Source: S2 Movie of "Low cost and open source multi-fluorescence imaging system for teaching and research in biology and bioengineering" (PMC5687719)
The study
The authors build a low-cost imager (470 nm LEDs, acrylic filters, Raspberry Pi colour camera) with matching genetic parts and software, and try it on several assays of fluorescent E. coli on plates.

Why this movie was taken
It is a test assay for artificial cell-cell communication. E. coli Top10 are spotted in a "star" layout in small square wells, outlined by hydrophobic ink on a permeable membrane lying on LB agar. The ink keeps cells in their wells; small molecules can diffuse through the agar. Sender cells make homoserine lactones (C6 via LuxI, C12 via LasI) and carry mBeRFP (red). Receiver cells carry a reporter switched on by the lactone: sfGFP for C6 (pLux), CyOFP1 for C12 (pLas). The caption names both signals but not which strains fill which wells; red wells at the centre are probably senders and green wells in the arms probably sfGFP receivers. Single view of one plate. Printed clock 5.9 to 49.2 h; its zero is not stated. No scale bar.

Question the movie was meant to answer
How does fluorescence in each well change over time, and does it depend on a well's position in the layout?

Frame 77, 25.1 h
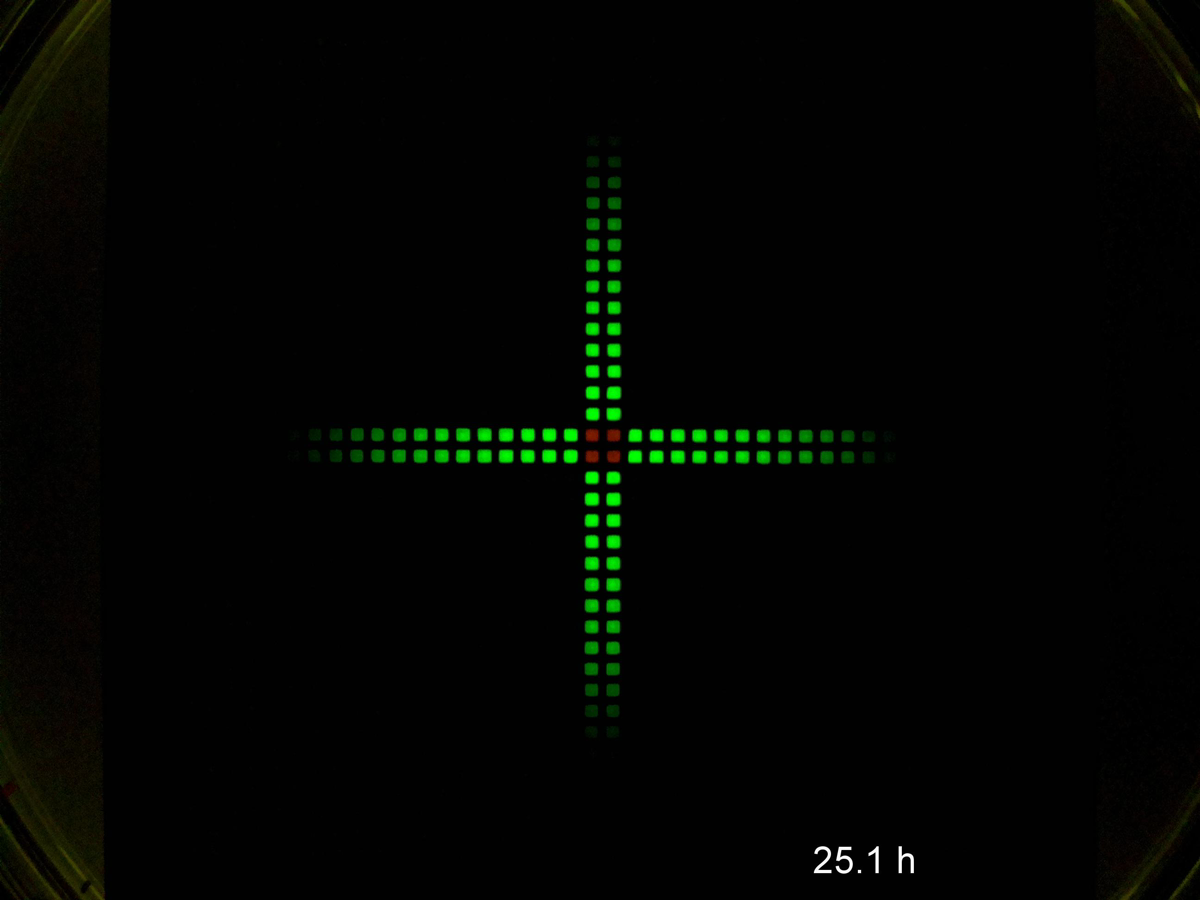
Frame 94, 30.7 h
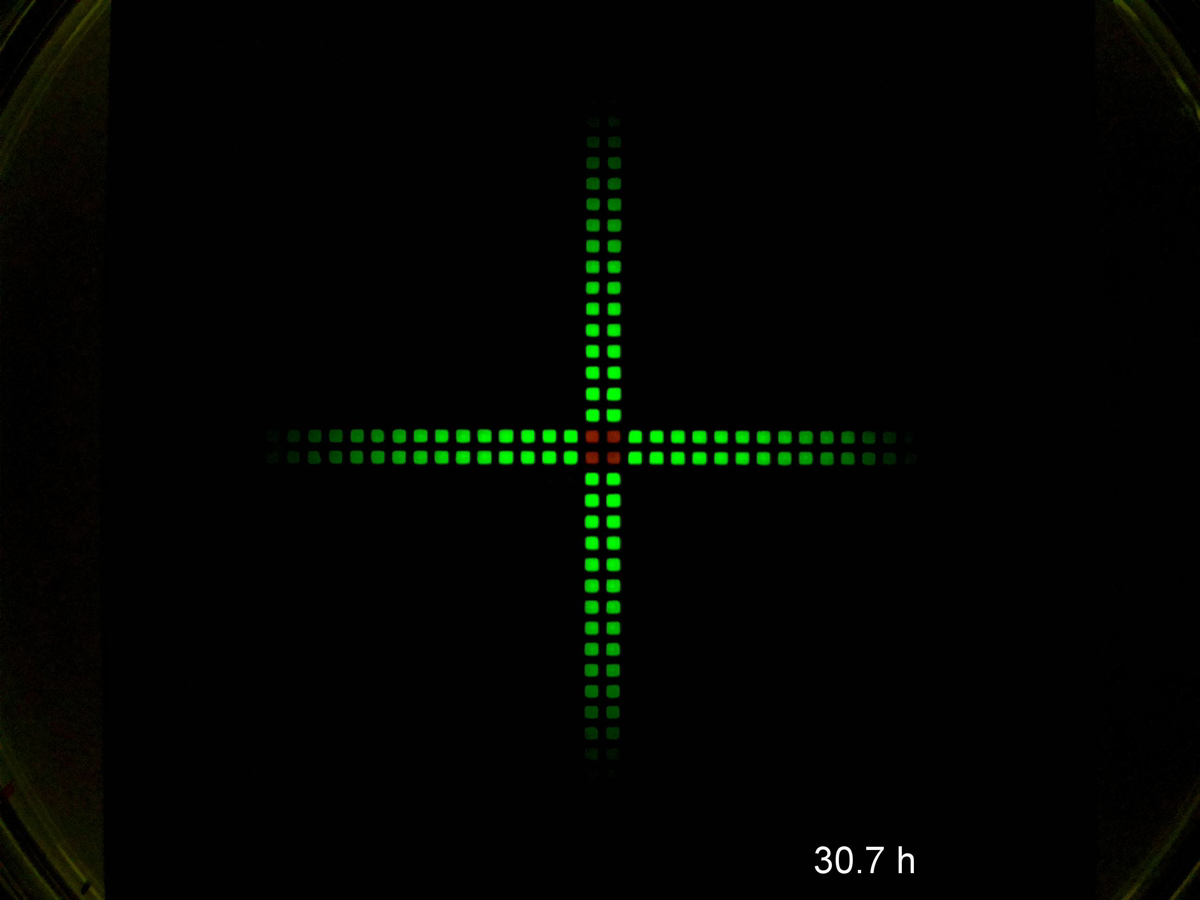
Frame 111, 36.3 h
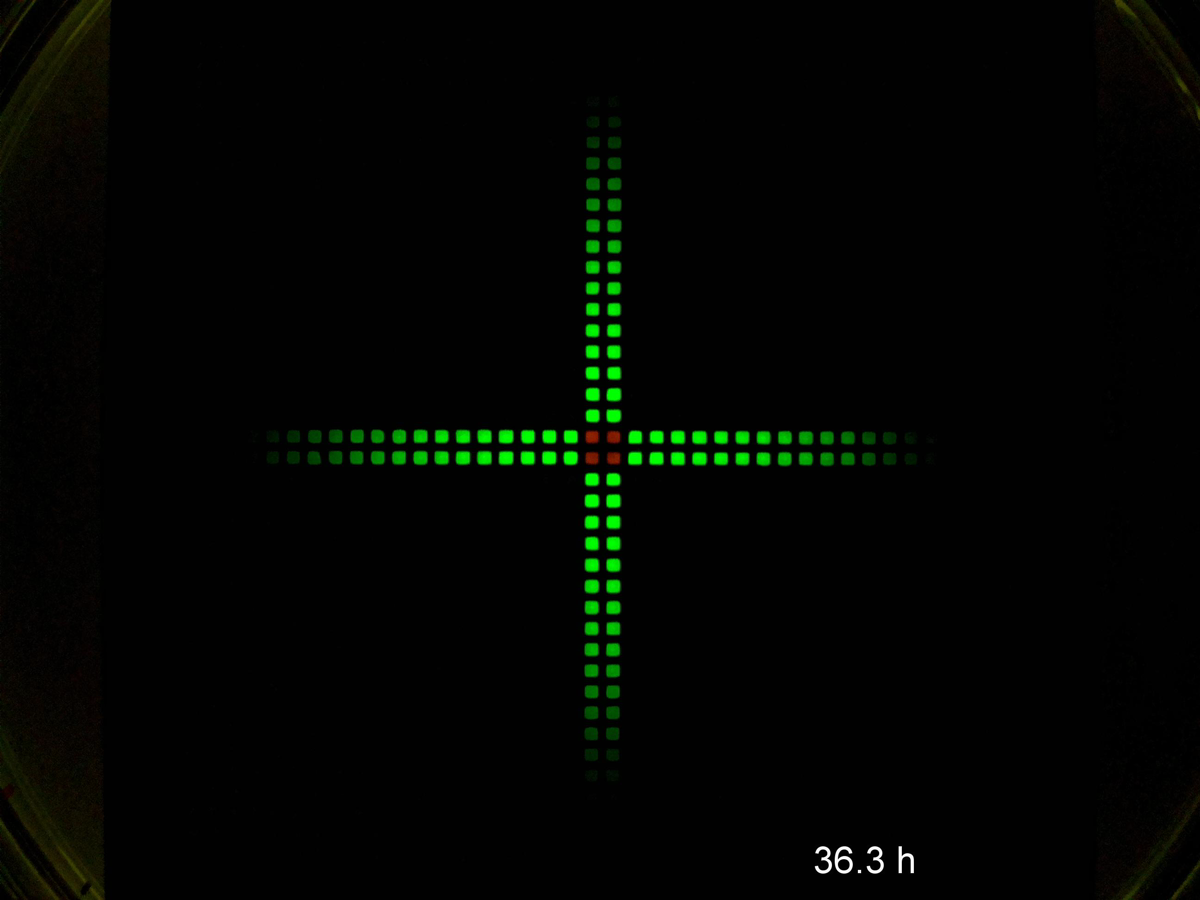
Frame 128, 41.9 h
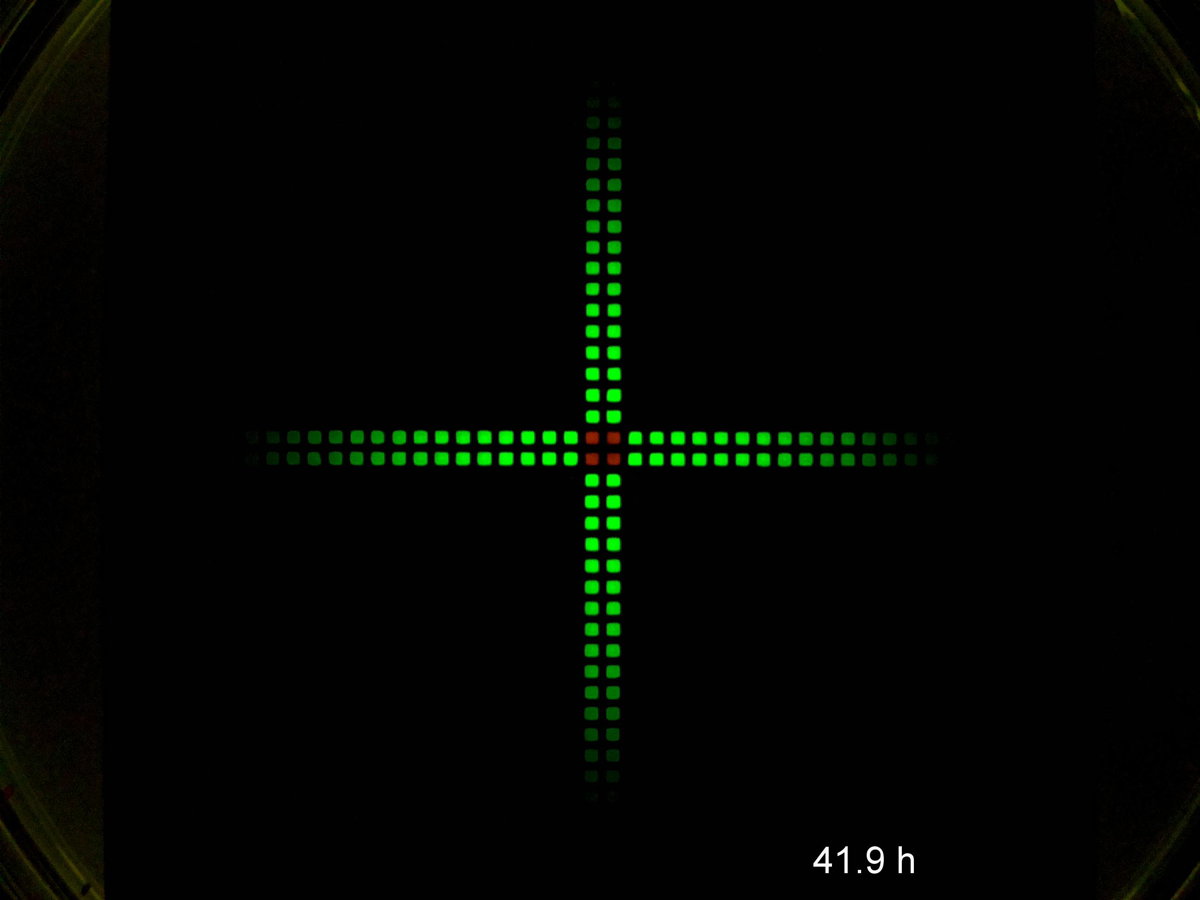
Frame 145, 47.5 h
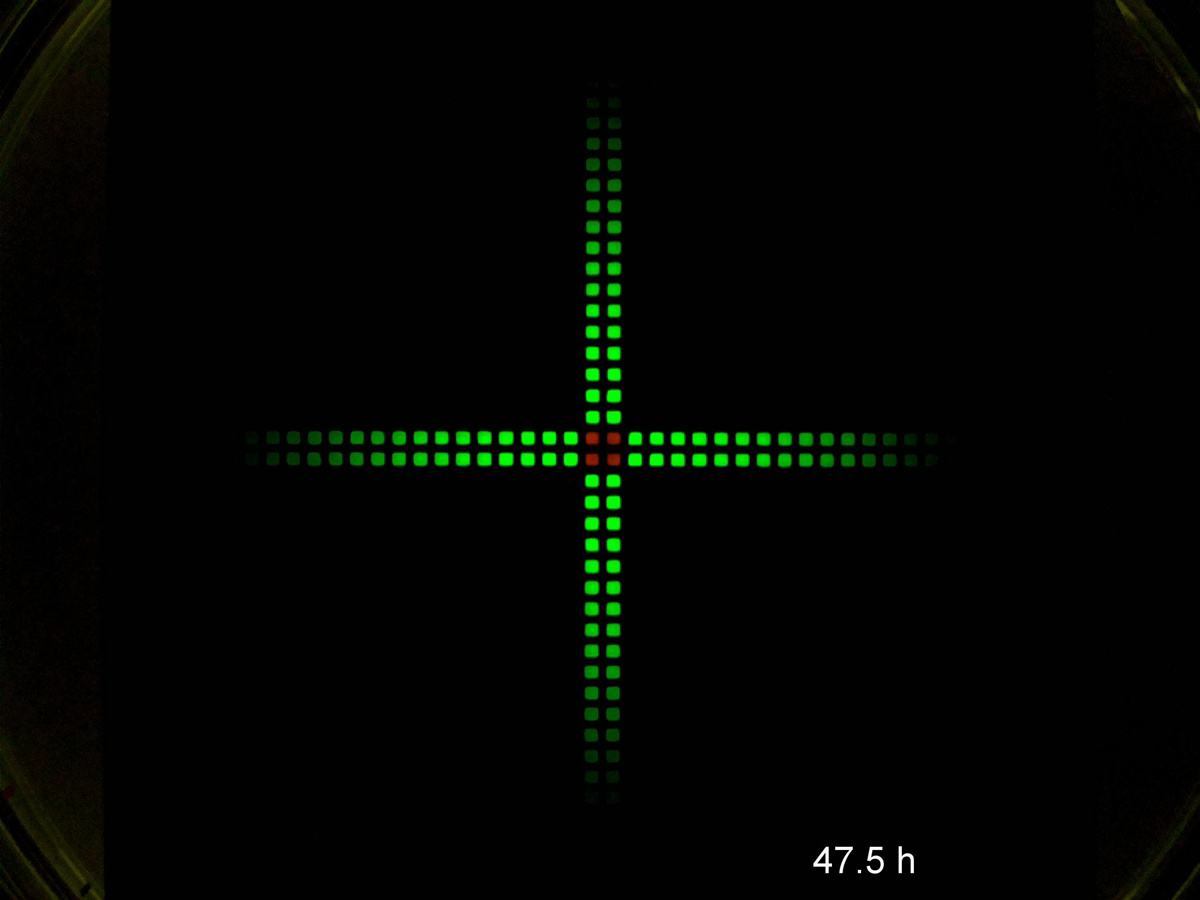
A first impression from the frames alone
The response stops across near and far receivers together, and the senders level off too. Seen: the sfGFP edge gains about two and a half wells from 25.1 to 49.2 h, where square-root spreading would give over five. Unsaturated receivers at very different distances lose their rate of gain together, roughly halving it every 5.6 h, and sender mBeRFP levels off over the same hours. Known: steady release into a thin sheet should keep raising the signal at distant points. Inference: a change shared across the plate, such as nutrient limits or ageing cells, stops new reporter synthesis, so the edge marks where cells ran out of capacity and not where lactone ended. Lactone loss, perhaps by alkaline hydrolysis, or lower output from the senders could also contribute.

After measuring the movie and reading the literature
Spread of a bacterial signal response nearly stalls
On one plate the glowing edge of bacteria answering a spreading signal slows far more than steady spread predicts, perhaps because ageing cells make less fluorescent protein, an effect already described, but the films cannot prove the cause.

The tests that would settle this, adding lactone late, placing fresh receivers on old agar, or a constitutive reporter in receivers, cannot be run on the films. The cause therefore stays untested.

What is seen is a stall on one plate. Four red sender wells switch on sfGFP in four arms of receivers. From 25.1 to 49.2 h the green edge gains 2.0 to 2.5 well pairs in 4 of 4 arms, where square-root spreading gives 5.1 to 5.5. Sender red also levels off by about 40 h.

Several measurements go against the first reader. The stop is not simultaneous: gain halves at about 20 h near the senders and 40 h at pair 15. Pairs 14 to 16 still rise at 40 to 49 h in 12 of 12 arm-pairs, while pairs 5 to 10 fall slightly in 24 of 24. The second plate, S1, does not stall at the same time: to 49 h its edge nearly follows square-root spreading, and it falls short only after about 40 h, in 2 of 2 strips. Its strip with nine senders gains faster than that with three in 18 of 18 matched comparisons, so signal supply still matters. Fading agar and rim, and shared brightness wobbles, add to the late flattening. Slower gain at a fixed brightness is partly what plain diffusion gives, so I no longer count it as evidence.

Models of the S2 plate favour falling receiver capacity. Steady release, lactone loss alone and sender stop alone fit badly; a receiver decline centred at 24 to 27 h fits to about 4.5 grey levels. But reporter turnover with failing supply fits as well if the display is linear, and fits S1 better there. Turnover in a few hours is unlikely for stable sfGFP, and constitutive sender red slows in the same hours, so I put declining capacity as a major contributor at 0.6 and as the sole cause at 0.1. Cells are weakened, not spent.

The source paper shows stills of the assay and, in the text read, no analysis of it. Its Fig 5E shows expression rate falling in other colonies. The idea is in print: a 2024 study found that receiver lawns lose responsiveness with age, tested by delayed induction, leaving a frozen snapshot of the signal. A 2016 study on the same membranes already normalised to expression capacity.

Verdict: a real stall in S2, overstated as simultaneous, best read as a partial example of a known limitation.

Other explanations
1. Reporter turnover or bleaching plus lost supply. For: equals shut-off in S2 at linear display and is the best S1 model there. Against: needs half-lives of about 3-10 h, unlikely for stable sfGFP in non-growing cells (general knowledge; tag not checked), and worse in S2 at gamma 2.2 (6.7-7.1 against 4.4). 0.2 as main cause.
2. Lactone loss or falling sender output. For: improves shut-off fits; sender number affects gain (18 of 18). Against: alone they fit S2 poorly; in S1 lactone loss alone (15.6/11.7) is not far from shut-off alone (10.8/9.5). 0.15 as main cause.
3. Fading light, clipping or saturation. For: agar and rim fade, shared wobbles. Against: correction shifts S2 halving times only to 4-5 h, and far wells rise while near wells fall. 0.05 as main cause; contributes.
4. Steady diffusion alone. For: fixed-level slope falls are partly expected, and S1 edge nearly fits square root to 49 h. Against: S2 edge short in 4 of 4 arms; no-decline fits fail on both plates. Below 0.02 for S2.

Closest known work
Nearest: PMC11197083 (2024, opened). E. coli lawns cease to respond to homoserine lactones; the response shrinks with delay between plating and induction and is gone at about 10 h for OC6; fluorescence stops changing and is called a snapshot of diffuser concentration at one time. Same: the first reader's idea, with a late-addition test. Differs: pipetted droplet, continuous lawn, earlier and more complete arrest. 
PMC4731010 (2016, opened): same ISO-GRID sender-receiver assay, normalised to gene-expression capacity with constitutive mRFP1 and a Gompertz growth model; stills at 1,500 min. Late freeze not seen in parts read.
PMC7608687 (opened): same membranes, bistable boundaries; parts read do not treat loss of response.
LEFT AS NEW: only this instance, living senders on gridded wells with a slow, incomplete decline to 49-57 h, on 2 plates.

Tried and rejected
Simultaneous stop (half-times ordered by distance). Fixed-level slope as proof of lost capacity: dropped, because self-similar diffusion also lowers it and the excess depends on the time zero (5 of 18 fits are not steeper than -1 with zero at 8 h). S1 as a straight repeat of the S2 stall: dropped. Earlier statement of a 1.1-1.6-fold S1 strip ratio corrected to 1.08-1.45. Steady source, lactone loss alone and sender stop alone in S2. First fit series with implausible Hill coefficients, replaced by bounded fits. A sharp biological event just after 28 h (shared wobble). Fading as full cause. S1 fits are poor and pick no mechanism.

